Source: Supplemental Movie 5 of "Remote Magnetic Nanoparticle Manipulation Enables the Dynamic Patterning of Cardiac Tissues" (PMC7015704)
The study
The authors load cardiomyocytes derived from human induced pluripotent stem cells with iron-oxide nanoparticles (20 nm core, coupled to an antibody against the surface protein SIRPA), mix them into liquid type I collagen (2 mg/mL), and expose the mix to permanent magnets of different shapes while the gel sets. They then examine the arrangement, viability and function of the cells.

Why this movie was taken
It shows a live hydrogel made with labelled cells over two stacked ring-shaped magnets (190–240 mT); Movie 4 is the labelled control made without a magnetic field. It is a single greyscale view, apparently transmitted light (bright-field), with no fluorescent marker mentioned. Constructs of this type are about 6 mm across, and only part of one seems to be in view. Frame interval, scale and exact age of the gel are not stated; many frames in the file are duplicates (about 82 of 187 are distinct).

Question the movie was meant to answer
Does the tissue in the ring-magnet hydrogel show mechanical activity, and if so, where and in what temporal pattern?

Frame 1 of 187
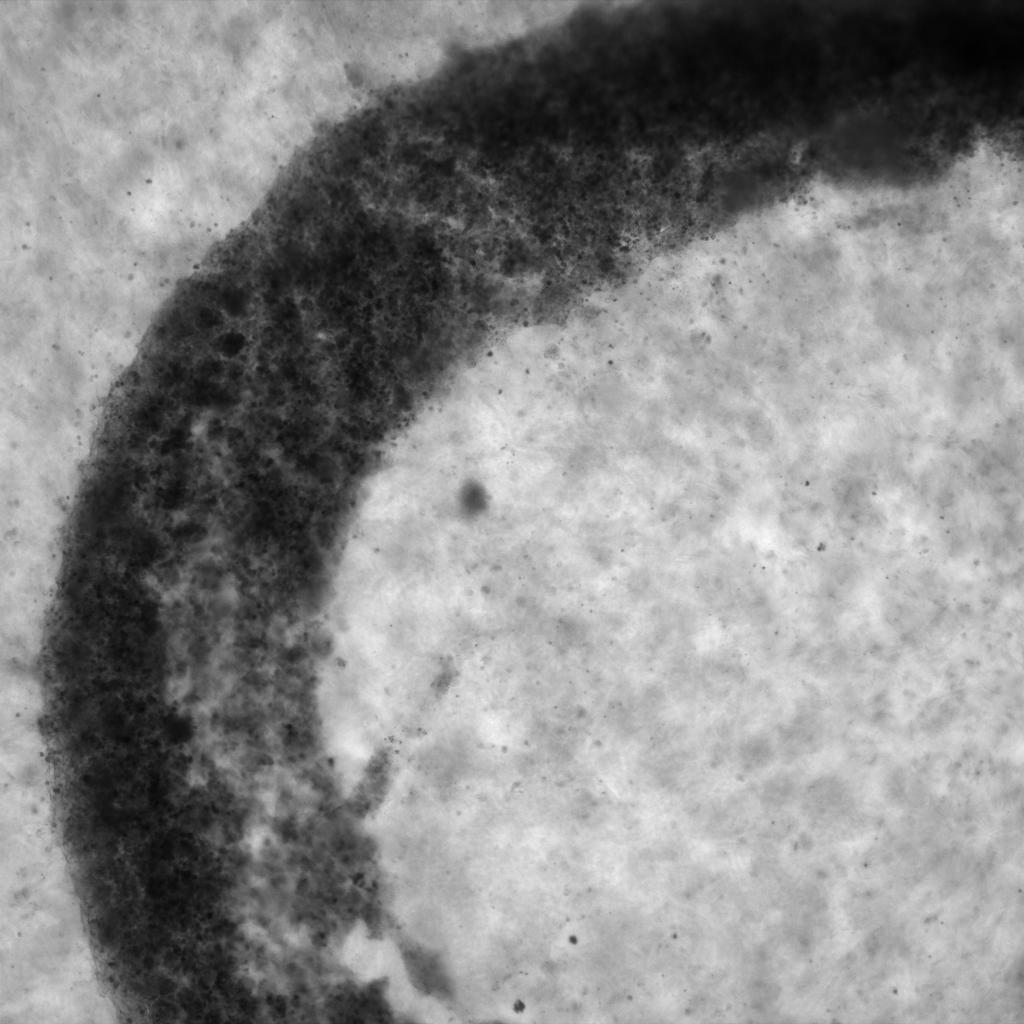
Human iPSC-derived cardiomyocytes have been gathered into a thick curved band, set in collagen that is nearly empty on both sides. SIRPA, the surface protein these cells carry, anchors the iron-oxide particles, so the ring magnets' field gradient could pull the cells through liquid collagen before the fibrils set and trapped them. The band blocks transmitted light because cells are stacked deeply, probably with some absorption by iron. Packing is uneven: the outer part is densest along much of the arc, the inner part is looser with paler gaps, darker rounded clumps sit within it, and a few strands and scattered cells or debris lie in the lumen.

Cardiomyocytes of this kind usually beat spontaneously: an action potential lets calcium in, the sarcoplasmic reticulum releases more, and sarcomeres shorten. Where cells touch, gap junctions can pass the impulse on, while collagen transmits the pull mechanically. Crowding should therefore favour shared beating, but touching bodies in an image do not prove coupling.

The movie will test whether the band contracts, whether it does so as one unit or in separate patches, and whether the sparse gel moves only because it is tugged. This single frame shows architecture; it cannot say whether the cells are resting or contracted.

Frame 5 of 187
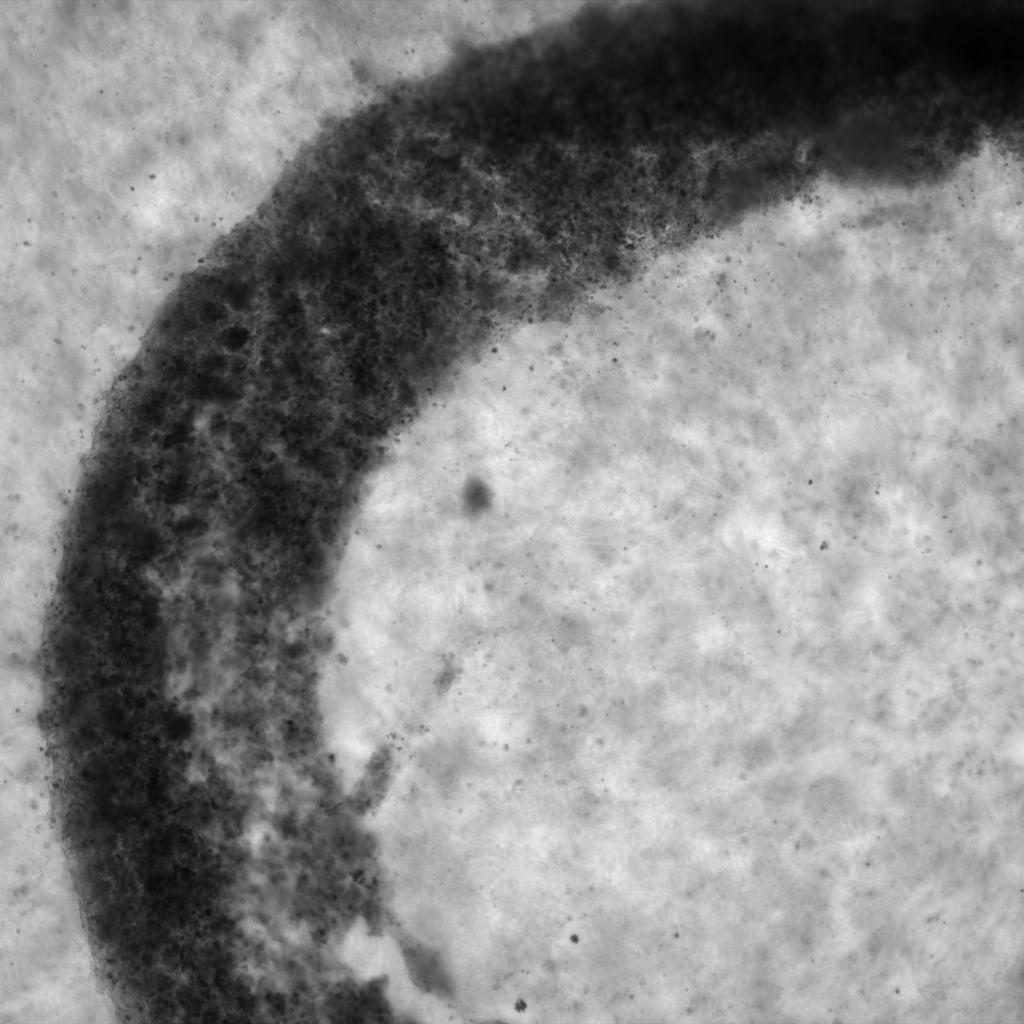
The cardiomyocyte band has started to move, most likely pulled by a contraction that begins toward its dense upper end. The shoulder first shifts slightly outward, then sweeps up the arc toward the densest segment by about 3% of the band's width. The upper arc travels almost as far, the lower arm a little over half as far, and the deep lumen least, so this is deformation of tissue and gel rather than movement of the whole field.

Local length says more than position. The upper arc shortens along its length by about 0.6% in the last few frames, while the shoulder is only just turning from its most stretched state and the lower arm is still stretched. Cells farther up, where calcium has probably already released and sarcomeres are shortening, would therefore pull on neighbours that have not yet contracted. Specks in the outer collagen ride along, presumably through attached fibrils. Recoil from an unseen earlier beat could add to the motion, and one stroke cannot establish rhythm or electrical coupling.

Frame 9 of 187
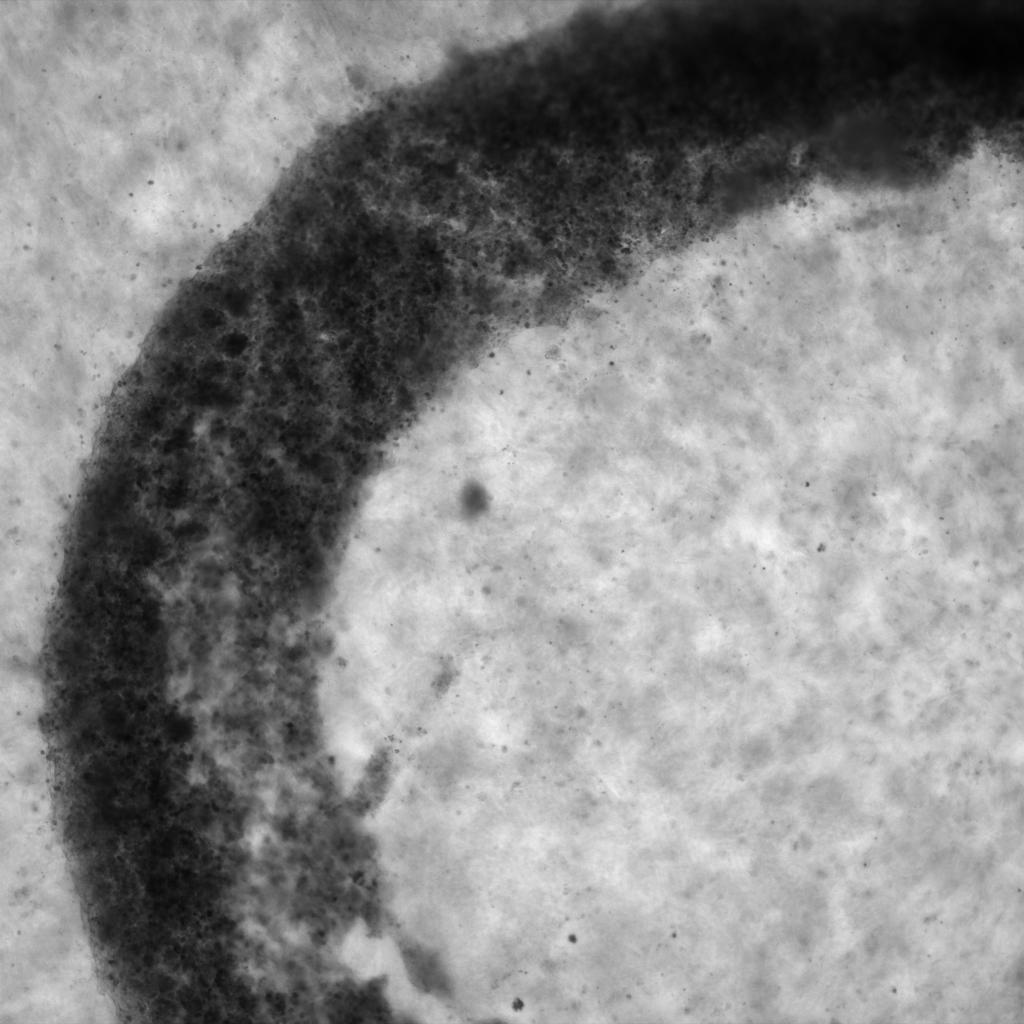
The cardiomyocyte band at the shoulder is now contracting, even though it is sliding back down the arc. The visible arc shortens along its length, by about 0.7% at the shoulder, and the shoulder is drawn toward the lumen as it slides away from the densest segment. A curved muscle band that shortens moves inward in just this way, so calcium-triggered sarcomere shortening is a better reading than passive release.

The shortening does not peak everywhere at once: the upper arc reaches it first, the shoulder about a frame later and the lower arm last, by the end of the interval. That order supports the earlier suggestion that contraction starts farther up the ring. The slide down the arc would then have two likely causes: the upstream tissue is letting go while the downstream tissue begins to pull. The lower arm moves back by less than half the shoulder's distance, and specks in outer collagen and lumen follow. The order could reflect a conducted impulse or mechanical tugging from cell to cell; motion alone does not separate them.

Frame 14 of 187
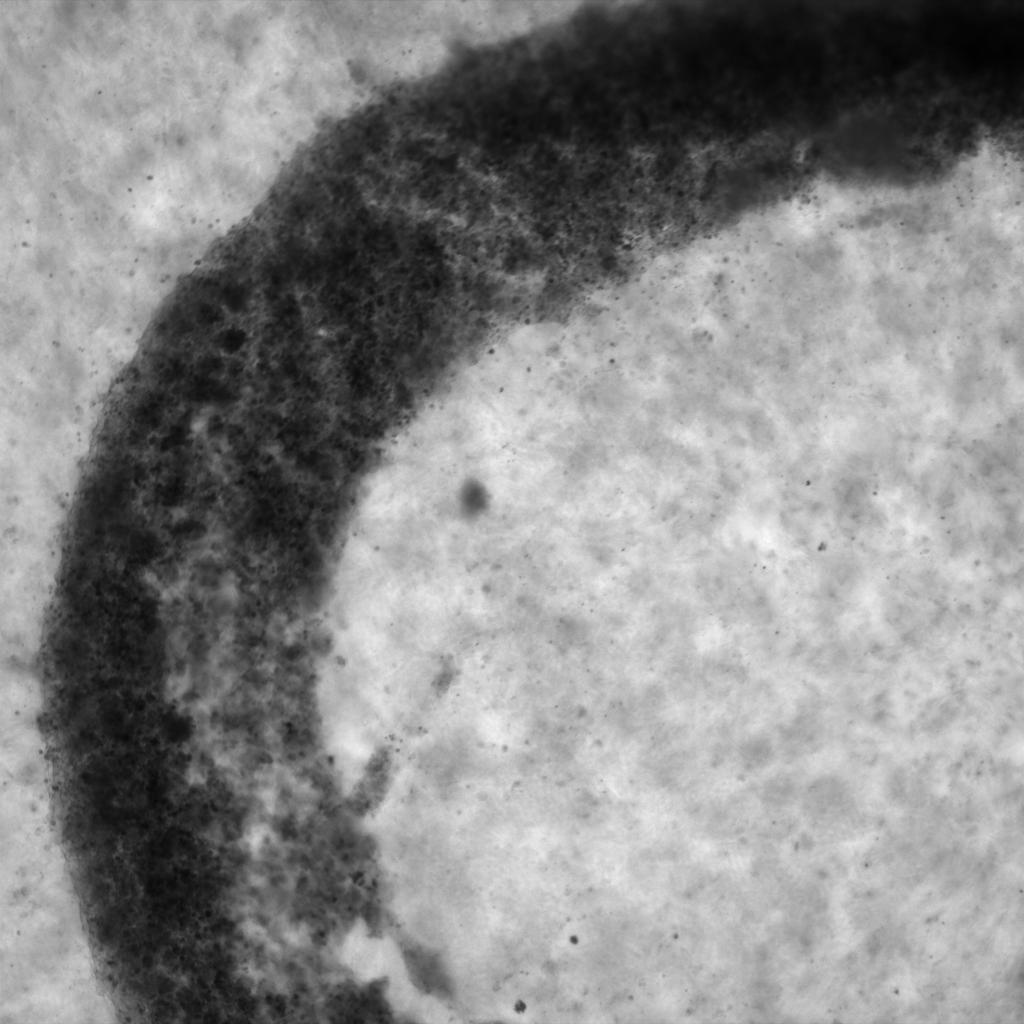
The cardiomyocyte band now relaxes, and the ring opens. Shoulder, upper arc and lower arm all lengthen along the arc, the shoulder by about 1%, undoing the shortening of the previous interval, and the band moves outward, away from the lumen. The far upper arc also slides away from the shoulder at the end, so tissue between them is stretched rather than carried by stage drift.

During relaxation SERCA and the sodium–calcium exchanger would clear calcium, cross-bridges would release, and stretched tissue and collagen would recoil; the motion fits, although it reports none of these steps. Lengthening again runs from the upper arc to the shoulder and then the lower arm.

Before the band can rest, the shoulder bottoms out and swings strongly back up the arc in the last frames, as in the first pull. A second beat is therefore arriving while the shoulder is still reaching its greatest length, with no quiet pause between them.

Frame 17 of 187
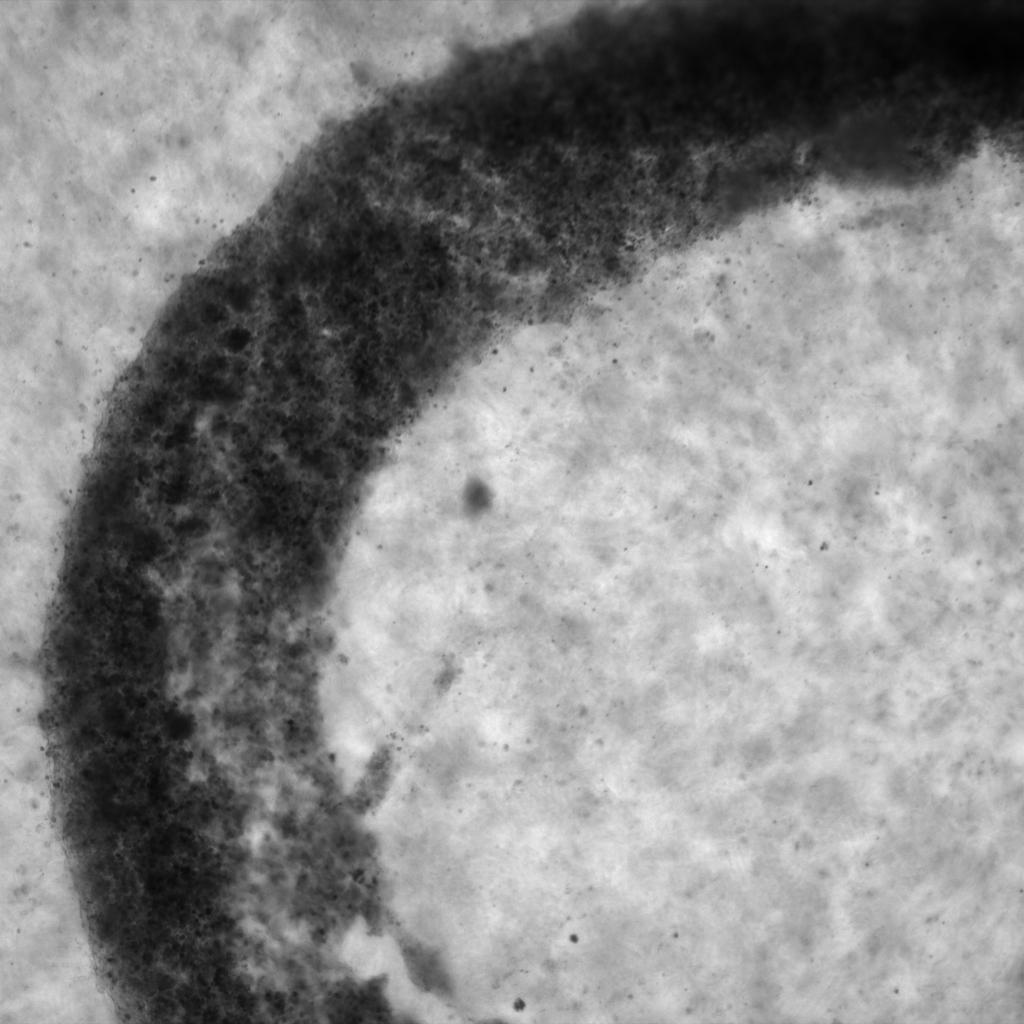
The cardiomyocyte band contracts again, in a second full pull. The shoulder sweeps up the arc toward the densest segment at least as far as in the first stroke, then turns and is drawn toward the lumen. The upper arc shortens first; the shoulder passes from its most stretched state to clearly shortened by the end, while the lower arm is only starting to recover from its stretch. The sequence of the first beat is repeating.

This fits tissue near the upper end contracting first and tugging cells that have yet to be activated, followed by shortening of the shoulder itself. The up-arc pull and the inward pull are then two phases of one beat, not two kinds of contraction. Outer collagen, lumen body and even deep lumen specks shift with the band by decreasing amounts, as expected if soft, attached gel carries the strain inward. The fibres that generate force could still lie partly beyond the view. Two beats suggest rhythm but do not yet establish its regularity.

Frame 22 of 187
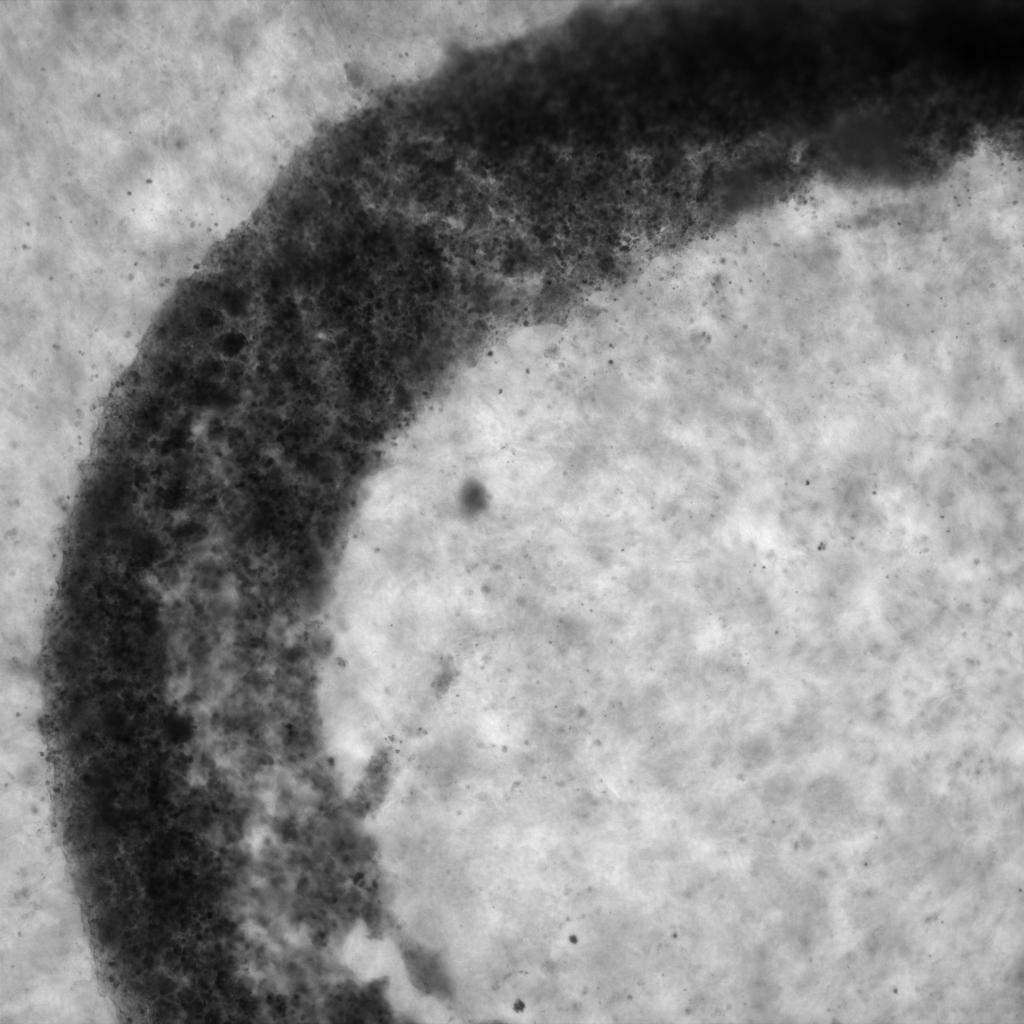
The cardiomyocyte band finishes its second contraction and then relaxes. The shoulder keeps shortening and moving inward for the first couple of frames while it slides down the arc, then lengthens and turns outward. The upper arc reaches greatest shortening first, the shoulder next and the lower arm last, about two frames after the upper arc. The same order has now appeared in both beats.

A soft, wet gel settling by itself would not rebound to the same size, so renewed force from the cells is the likely driver. The order favours excitation travelling down the visible arc, probably through gap junctions between touching cells, though mechanical tugging could contribute. Lengthening fits falling calcium and cross-bridge release followed by recoil of tissue and collagen.

The lower arm takes part: it slides down the arc by more than half the shoulder's distance and shortens by a similar fraction. The shoulder's greatest shortening falls about ten movie frames after that of the first beat.

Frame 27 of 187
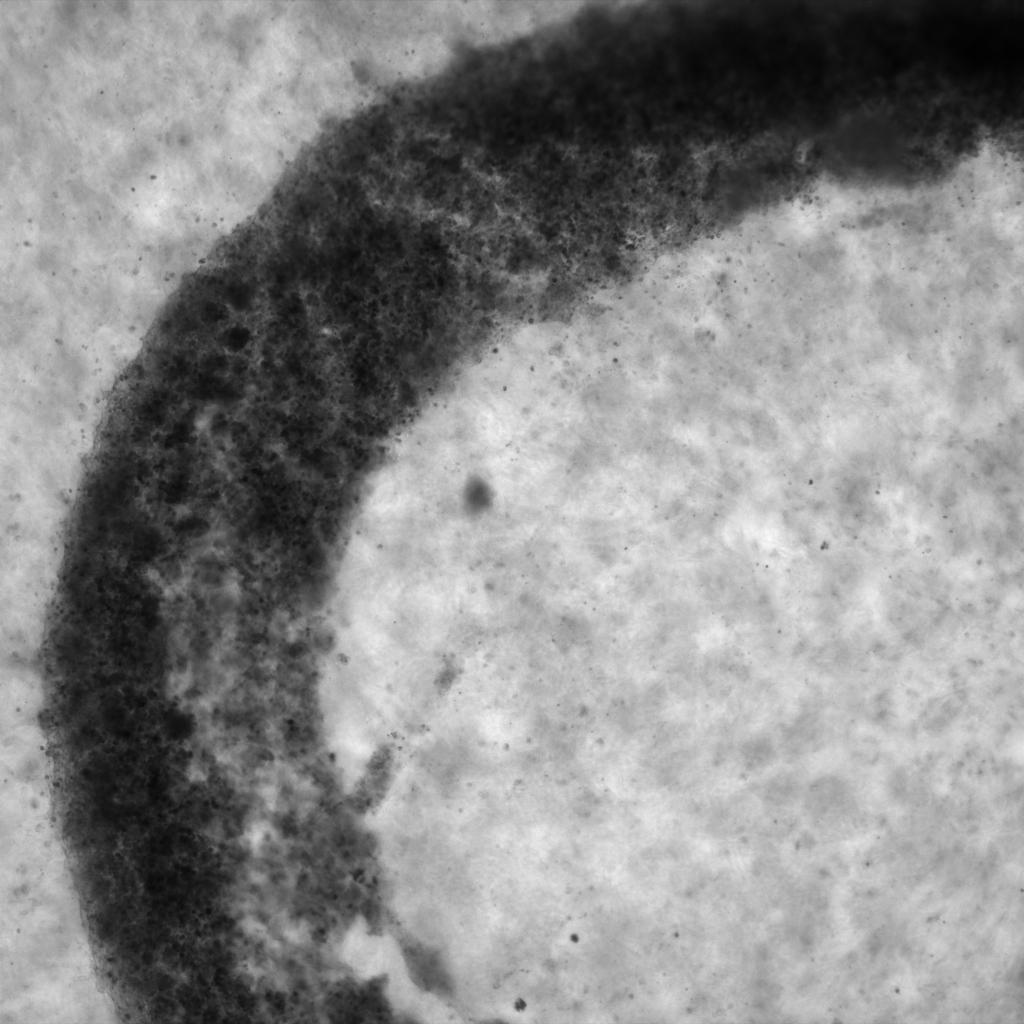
The cardiomyocyte band completes its relaxation and is caught up in a third beat. At first the shoulder moves outward and lengthens to its greatest stretch; it then sweeps up the arc toward the densest segment, over the same range as in the first two beats. The upper arc has already begun to shorten while the shoulder is still lengthening, and the lower arm reaches its greatest stretch last.

The downstream tissue is thus stretched just as the upstream tissue contracts. In hearts activated out of step, early-contracting muscle likewise stretches muscle that contracts late; here the same effect would explain the long up-arc slide of tissue that is not yet shortening.

The lower arm is pulled up by well over half as much as the shoulder, so it is neither anchored nor mechanically isolated. Outer specks and lumen follow with decreasing amplitude. Up-arc pulls now recur about every ten to eleven movie frames and are alike, which makes a regular rhythm likely.

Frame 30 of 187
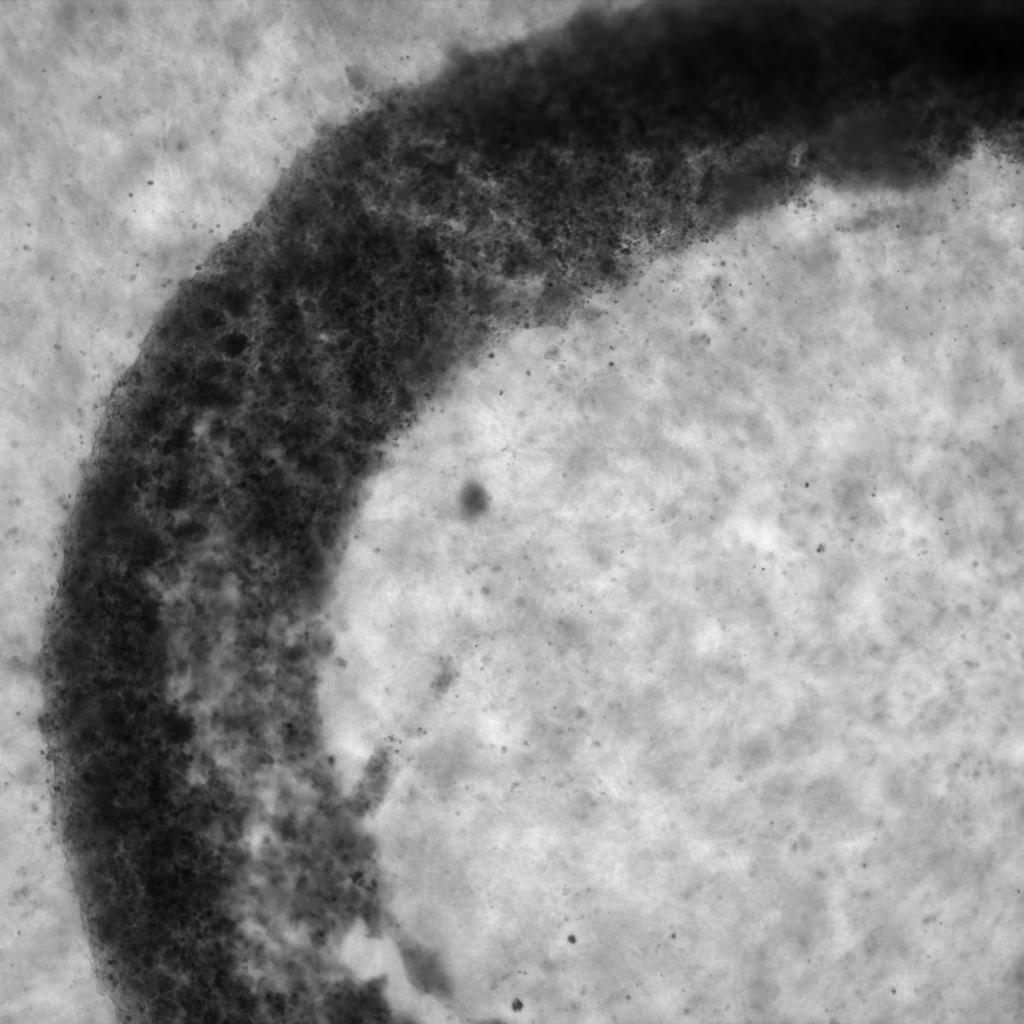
The cardiomyocyte band contracts through the shoulder in the main phase of its third beat. The shoulder slides down the arc and moves inward while it shortens to its maximum; the lower arm turns from stretched to strongly shortened, and the upper arc passes its peak and begins to lengthen. The far upper inner edge is drawn inward too, so the visible ring is tightening as a whole, with the downstream part a little later.

Sarcomere shortening spreading down the arc accounts for both movements: the band shortens, and its middle is pulled away from the upstream tissue toward the part that is shortening later. Mere release of the earlier up-arc pull would lengthen the band rather than shorten it. Lumen body, outer specks and deep lumen shift in graded amounts, which argues against stage drift.

The repeated order of shortening strengthens the case for a travelling contraction. Whether the impulse starts at a pacemaker beyond the upper end or comes round the unseen part of the ring is open.

